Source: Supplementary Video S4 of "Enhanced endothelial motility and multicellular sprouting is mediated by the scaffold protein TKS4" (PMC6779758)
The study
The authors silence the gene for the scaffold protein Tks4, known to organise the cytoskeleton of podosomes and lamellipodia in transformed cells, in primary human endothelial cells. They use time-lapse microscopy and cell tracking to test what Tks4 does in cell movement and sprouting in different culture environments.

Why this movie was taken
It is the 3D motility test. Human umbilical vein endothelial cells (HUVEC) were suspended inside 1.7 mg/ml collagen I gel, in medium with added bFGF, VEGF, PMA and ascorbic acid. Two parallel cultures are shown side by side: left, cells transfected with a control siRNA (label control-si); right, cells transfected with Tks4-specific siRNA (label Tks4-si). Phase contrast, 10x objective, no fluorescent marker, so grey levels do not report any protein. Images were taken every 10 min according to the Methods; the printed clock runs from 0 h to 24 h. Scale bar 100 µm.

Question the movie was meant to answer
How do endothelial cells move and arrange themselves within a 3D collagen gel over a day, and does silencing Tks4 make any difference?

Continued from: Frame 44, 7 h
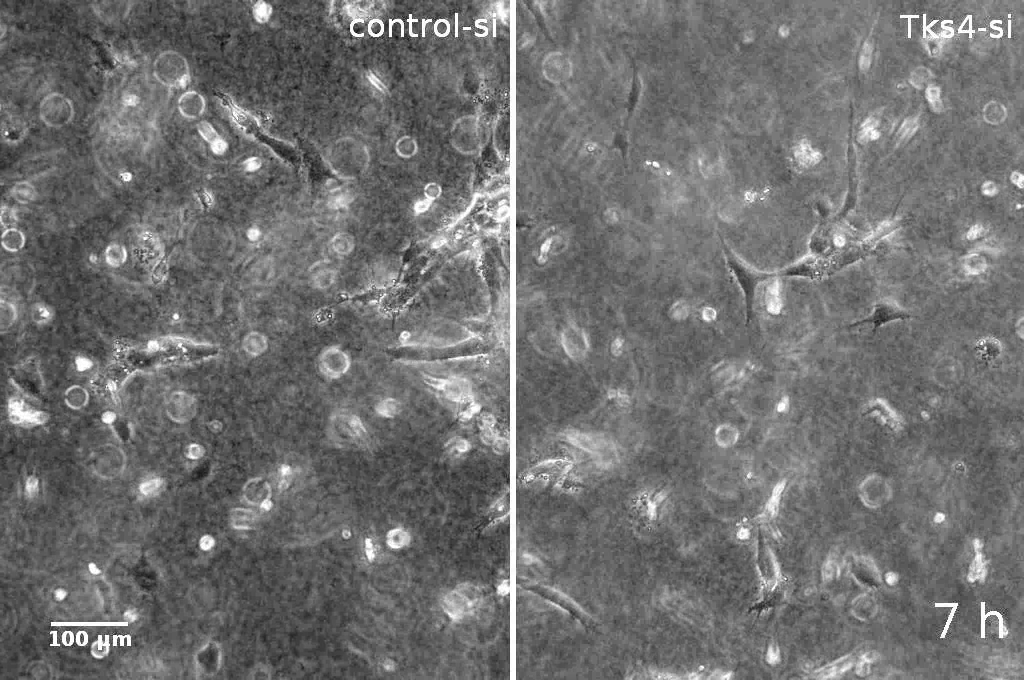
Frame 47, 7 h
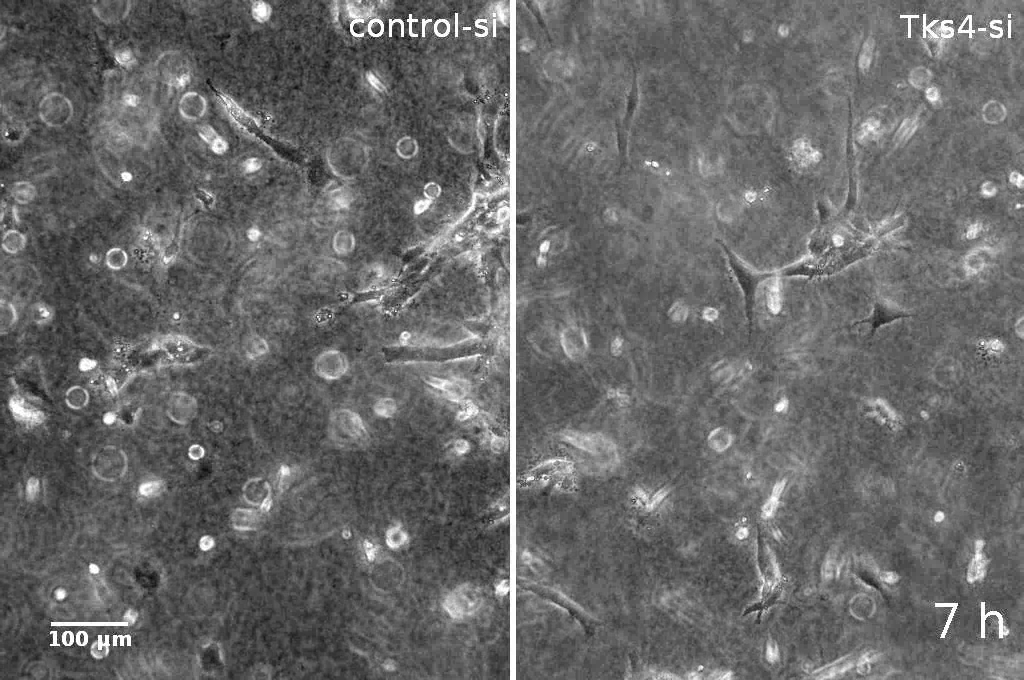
The lone control cell that had rounded up is gripping the matrix again. Its oval body sends out a thin process that lengthens until it reaches the outline of a small granular body above, although the two may lie at different depths. This recovery supports reading its contraction as part of a protrusion cycle, not as death. The upper elongated control body sheds its ragged outline and pushes out a fine tip at the end away from the round neighbour, probably by actin assembly at the pole while actomyosin clears the sides. The left-hand cluster draws in its blunt arm, so the straight cord was not stable, though blurring there may exaggerate the loss. The compact cell below it shrinks further.

Among silenced cells, the small stellate cell spreads into a four-pointed body and the upper spindle smooths, while the branched cell's foot narrows. The central bridge and rising process persist. Repolarisation and anchored extensions thus continue in both cultures, with little cell-body travel.

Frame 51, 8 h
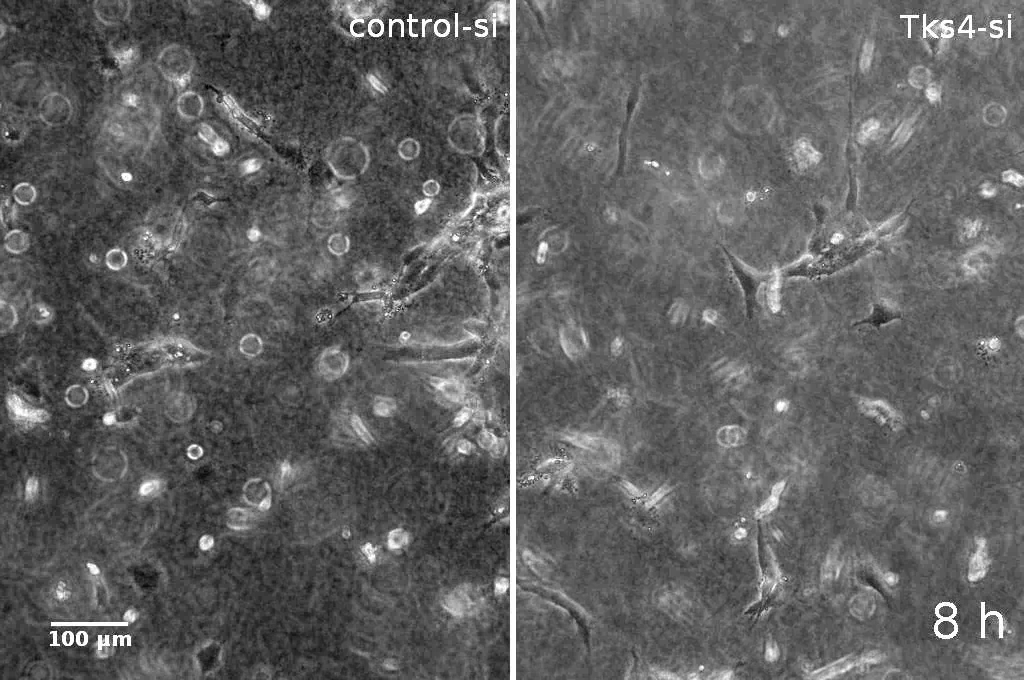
The silenced central group is gathering its effort into a second outgrowth. Several blunt spikes on the side away from the bridge give way to one tapered tip, and the group's body becomes smoother. This is probably actin assembly continuing at one well-gripped front while actomyosin withdraws the competitors. The bridge and rising process persist, though the process's far end fades, perhaps with focus. The bridging cell's lower arm shortens, the small stellate cell draws in its long side arm, and a curved cell near the lower edge extends its tapered end. One round silenced cell becomes a doublet, possibly by cytokinesis, although overlap in depth could look the same.

In the control culture, the granular body reached by the lone cell flattens and sends a pointed arm sideways. The process stays aligned with it, so it may be that cell's own leading end, not a separate neighbour. The border cluster keeps its leading arm, and the left-hand cluster barely changes. Tip selection thus continues with Tks4 silenced.

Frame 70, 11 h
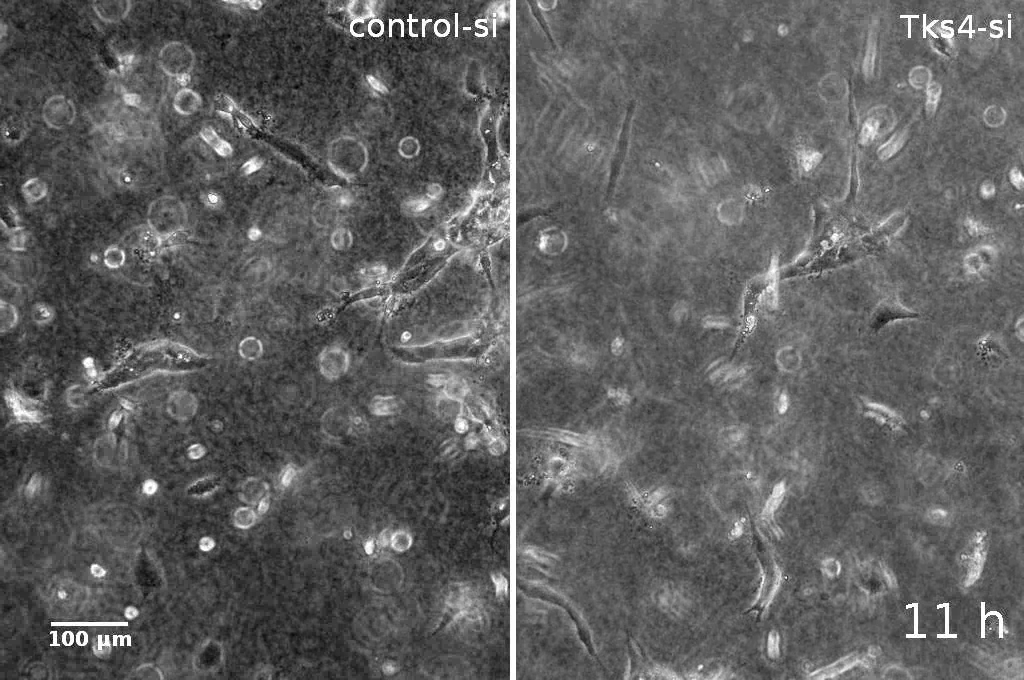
Two control outgrowths are trying to join around a patch of collagen. From about 9 h, fine processes descend from the flank of the border cluster, and the parallel strand below, after a slight recoil, points its tip at them. The two touch in projection between about 10.7 and 11 h, then slip apart, and by the end of the interval they lie roughly 10 µm from each other. This looks like tentative contact before firm adhesion. In other 3D cultures, such contacts can start anastomosis, probably helped by tension-aligned fibres, but phase contrast shows neither junction nor lumen. The left-hand cluster and upper elongated cell also become smoother and tapered. The lone control cell withdraws its process, while the small body at the far end rounds up separately, so that body was probably a neighbour rather than its leading end.

Silenced cells consolidate too: the bridging cell withdraws its upper arm and extends its lower one, turning the bridge into a longer cord. The central group's second outgrowth becomes blunter, so that front is not steadily advancing. Only the control comes near closing a loop, but its larger starting cluster prevents attributing this to Tks4.

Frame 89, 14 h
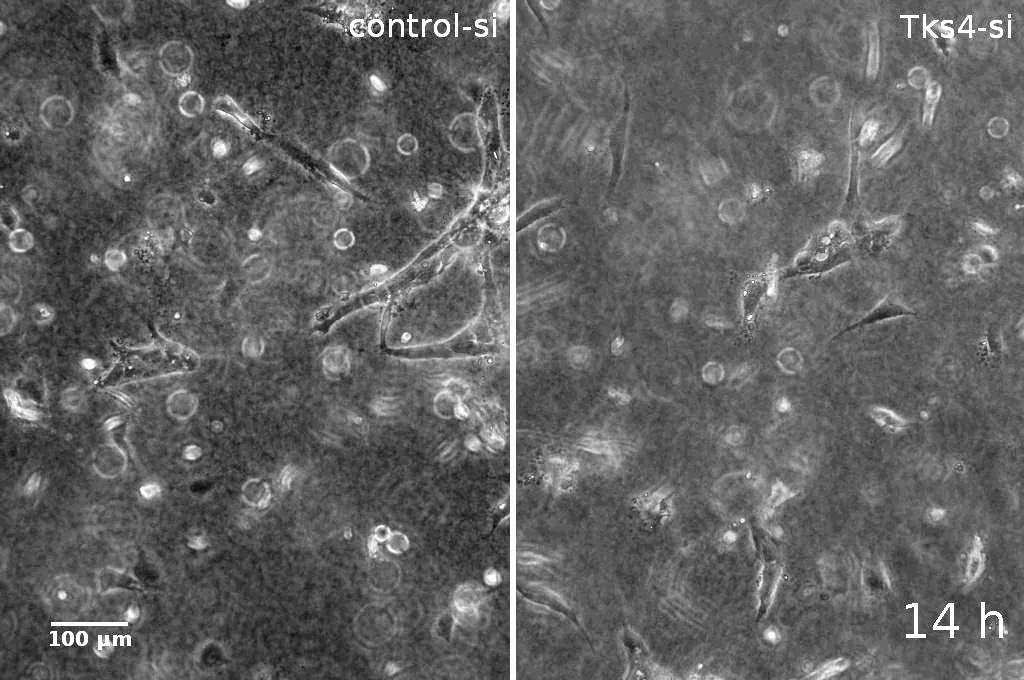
The control loop is closing firmly while nearby tips are still exchanged. The first contact between the border cluster's branch and the lower strand fails: the strand's tip recoils and blunts, leaving a gap of about 20 µm near 12.5 h. The strand then advances again and joins the branch at about 13 h, and the link becomes sharper and straighter. This is probably actomyosin tension straightening a connection that has gained adhesion. About an hour and a half of unbroken contact makes chance overlap less likely, though a junction or lumen remains unproven. The upper strand narrows and, around 13 h, pushes its leading tip past the small granular body that had seemed to cap it. The upper elongated cell advances its tip past its round neighbour. The left-hand cluster instead blunts its tapered end late on, as a new arm rises from its flank, so its smooth form did not last.

In the silenced culture, the small stellate cell, long a prober, extends one tail from about 12 h and becomes a spindle over 100 µm long. The central group keeps its bridge, but the bridging cell withdraws its lower arm, reversing the cord's lengthening, and the group becomes more compact. Silenced cells thus still polarise; the loop remains a single control example.

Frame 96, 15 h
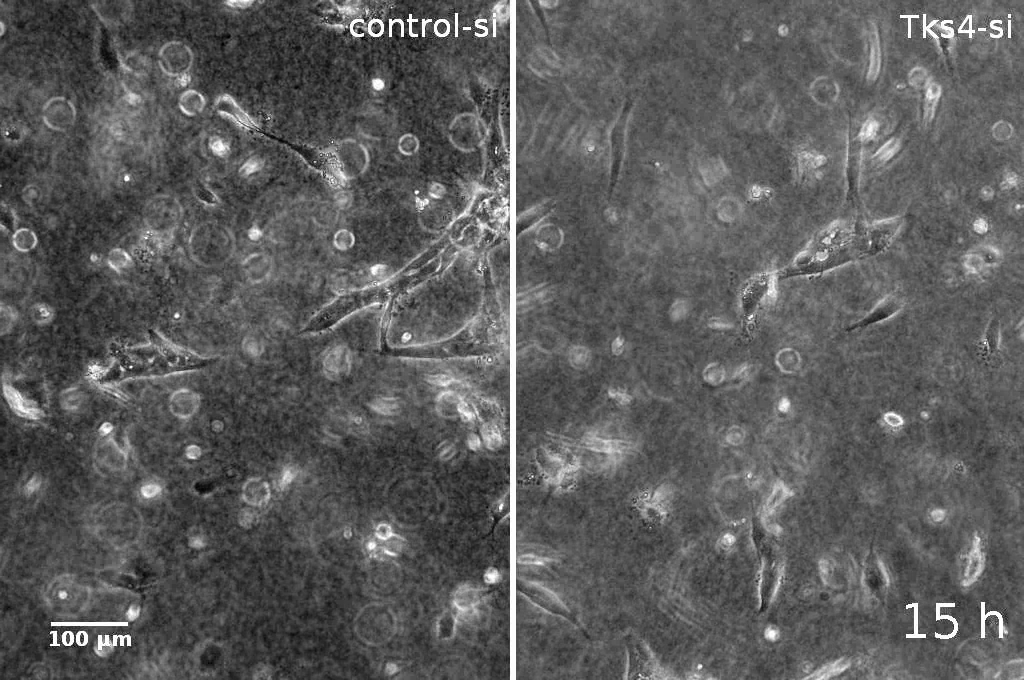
The upper elongated control cell abruptly loses the end it had pushed past its round neighbour. Its long tip first stays extended, then within 10 minutes collapses into a bright, granular mass beside that neighbour, while the shaft thins and the opposite end stays anchored. This is probably adhesion failure at the tip, with actomyosin crumpling and blebbing the surface. Early death of the cell, or of one cell in a short chain, could look the same, so recovery or fragmentation will be telling.

The left-hand cluster reverses its recent blunting and draws out a tapered tip, while its opposite end turns granular late. The border cluster's leading tip ends sharper and slightly farther forward, and the loop's link holds, strengthening the case for stable contact.

Among silenced cells, the newly formed spindle shortens from about 115 to 75 µm by drawing in both ends, mostly the one opposite its tail. It keeps a single tail, so it has lost length without losing polarity. A short cell below it rounds into a compact oval, from detachment, mitotic rounding or injury. The bridge and rising process persist, so lasting and reversible extensions coexist in both cultures.

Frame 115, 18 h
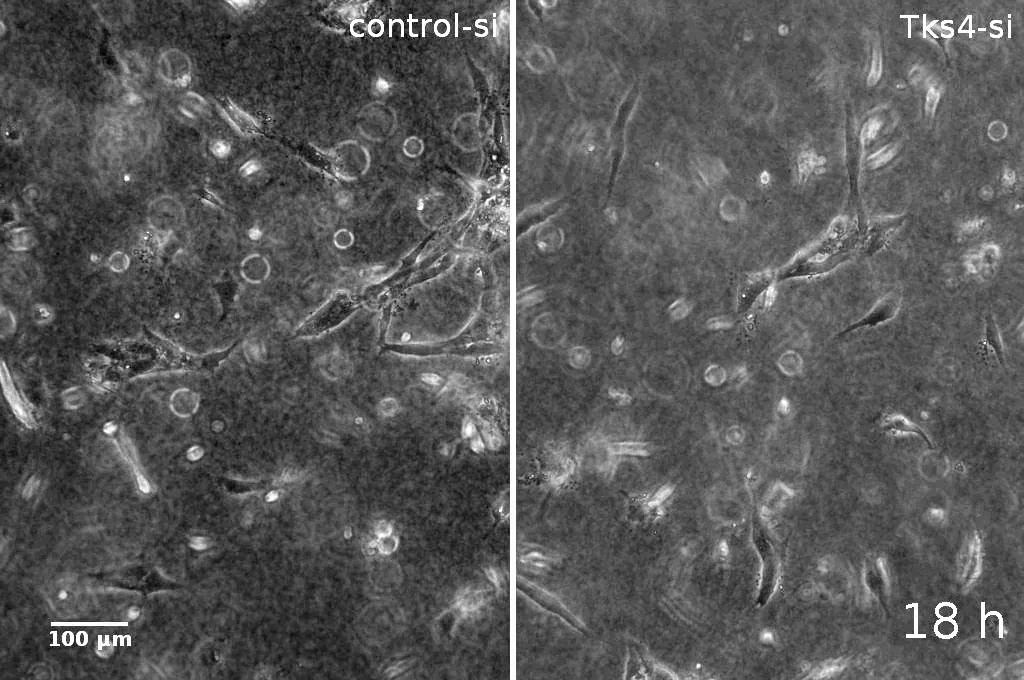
Two control groups are now extending toward each other across open collagen. Both tips move: the left-hand cluster's tapered tip gains about 25 µm and then stalls, and the border cluster's leading tip gains about 20 µm, so the gap shrinks from roughly 110 to 60 µm. A stationary round body lies in the remaining gap. Shared tension along aligned fibres could guide this, but chance orientation is possible, and the tips have not touched. The border strand narrows behind its leading cell, making that cell more distinct while the loop's link holds. A dark, angular cell appears between the groups midway and grows a tail, by spreading or by entering focus.

The upper elongated control cell loses its bright granular mass and regains a dark, flattened end beside its round neighbour, which favours recoverable adhesion failure over death.

The silenced cell that rounded into an oval starts to elongate by about 16 h and becomes a bent, tailed cell. With no division visible, transient detachment now seems likelier than mitosis or lasting injury. The silenced bridge and rising process persist, so regripping and stable extension both continue after Tks4 silencing.

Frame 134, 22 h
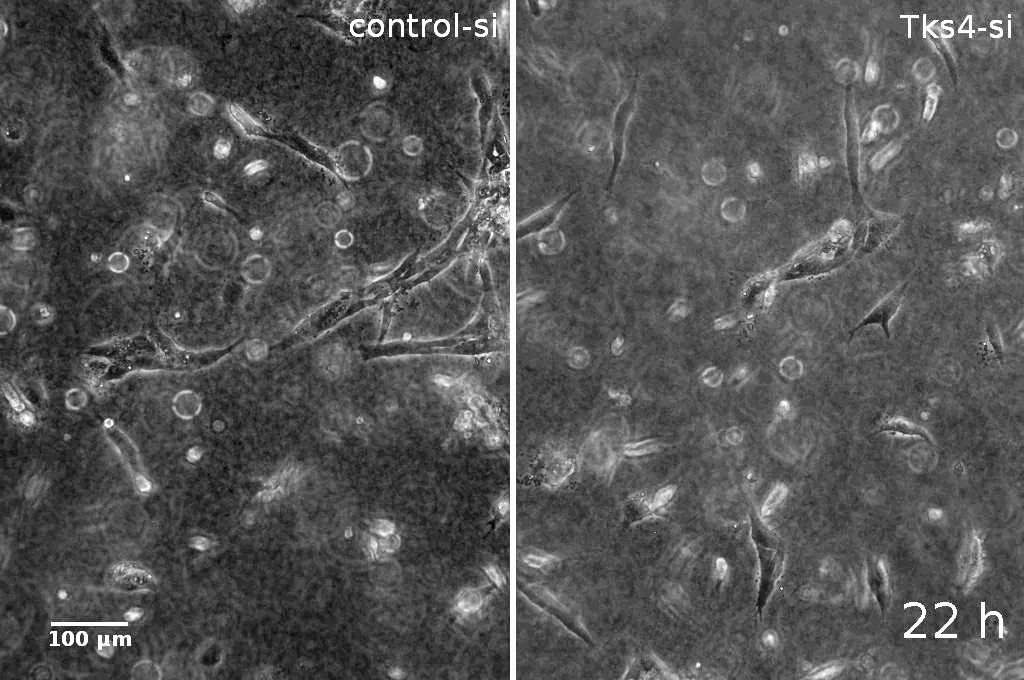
The two control groups nearly close the gap between them and now line up as one interrupted cord more than 500 µm long. The border cluster's leading cell does most of the closing: its tip advances about 20 µm and shows fine spikes near 20 h, then draws into a slender process that reaches one side of the stationary round body. The left-hand tip lies at the other side, so the visible tips end about 35 µm apart with the round body between. This is probably actin-based probing followed by adhesion and tension. The round body may be a cell linking the two groups, or may only overlie a hidden contact, so a junction is unproven. The loop's link also holds, and the lower strand's tip pushes past it. In contrast, a spread control cell near the scale bar collapses late into a granular oval, by detachment or injury.

Among silenced cells, the spindle that shortened at 15 h grows a third point, while the bent, tailed cell stays spread and lengthens its opposite end, confirming recovery from its rounding. A cell at the edge of the silenced field throws out a slender arm of about 65 µm, then withdraws it within about an hour and points another way. The central group's rising process persists. The approach is one control example between already large groups, so it cannot establish a Tks4 effect.

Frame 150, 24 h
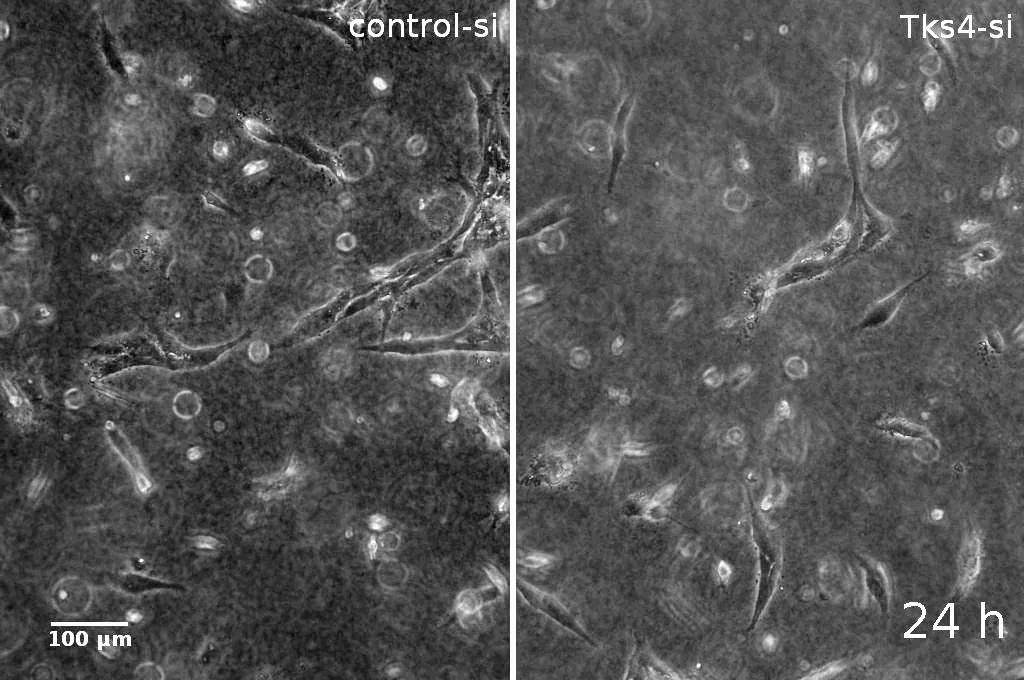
The control alignment holds through the last two hours while single cells keep cycling between grip and release. The left-hand and border groups stay lined up on either side of the round body, but their visible tips remain about 30 µm apart, so the cord is not shown to be continuous. The loop's link persists, which makes lasting contact there likely, although a junction or lumen remains unproven. The control cell near the scale bar, collapsed at 22 h, spreads quickly into a dark, tapered spindle, so reversible detachment now looks likelier than lethal injury. A blurred control cell in the lower centre extends a pointed arm, keeps it for over an hour, then loses it, probably because adhesion yields to actomyosin tension.

The silenced three-pointed cell keeps its arms until late, then becomes a spindle with one fine tail. The upper silenced spindle balls up one end near 23 h and re-extends it within the hour. The central group's bright, rounded cell flattens into the cord, and its rising process persists. Tks4-silenced cells therefore still polarise, regrip and maintain multicellular extensions at 24 h. The control has the longer chain, but no single silenced cell shows an obvious motility block. Residual Tks4 and unequal starting clusters mean tracking of many cells is needed.

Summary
Endothelial cells embedded in collagen grip fibres, extend arms, and either hold or withdraw them, probably through actin assembly, integrin adhesion and actomyosin pull. At 0 h most cells were round and single, with a few spread cells and clusters in both cultures. From 1 to 3 h, engaged cells built longer protrusions. By 6 h, the control border cluster had sent out parallel strands, and the silenced central group had a bridge and a long rising process. Single cells meanwhile cycled between spindle, branched and rounded forms, with little net travel. Two control strands touched near 11 h, parted by about 20 µm near 12.5 h, and joined at about 13 h into a loop that held to the end. Between 15 and 22 h, two control groups grew toward each other until their tips lay about 35 µm apart on either side of a round cell, forming an aligned, interrupted cord more than 500 µm long. The silenced group became a more compact cord and kept its rising process. Many cells remained round, and no lumen or junction could be confirmed.

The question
The movie answers the first part fairly well: cells mostly elongate, probe and retract in place, while clusters extend and associate into cords (3, 6, 14 and 24 h). It answers the Tks4 part only partly. Silenced cells still protrude, polarise, regrip and maintain a multicellular process (6 and 24 h), so there is no obvious block to movement. The differences that do appear favour the control. It forms the longer, looped chain (14 and 24 h), and its dark, spread cell outlines change somewhat faster, with about 60% of their area still in place after 4 h against about 69% in the silenced culture. This agrees in direction with the published caption, which credits the control with higher motility and longer chains. The difference is small, the two panels differ in contrast, few cells contribute, and the control began with the larger cluster (0 h). With one field per condition and unknown residual Tks4, this movie alone suggests a modest effect but cannot establish it.

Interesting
First, several cells in both cultures collapsed into compact or granular bodies and later spread again, including the upper control cell (15 to 18 h). This could be adhesion failure and repair rather than death. I am fairly confident of the recovery, not of the cause. Live actin and adhesion markers with a death dye, plus myosin inhibition, would test it.

Second, two control groups aligned and approached across open collagen, and stopped at opposite sides of one round cell (15 to 24 h). Fibres tensed between them may have guided the tips, or the round cell may have attracted or linked them. My confidence is low, from one example. Fibre reflection imaging, a junction marker and laser cutting of the intervening collagen would separate these from chance or soluble cues.

Third, some cells stayed round for 24 h beside active ones, while clusters kept their long extensions. Contact with neighbours may favour stable protrusion, or the round cells may be damaged. My confidence is moderate for the pattern, low for the reason. Viability staining, z-stacks and seeding defined single cells or equal-sized clusters would distinguish these.

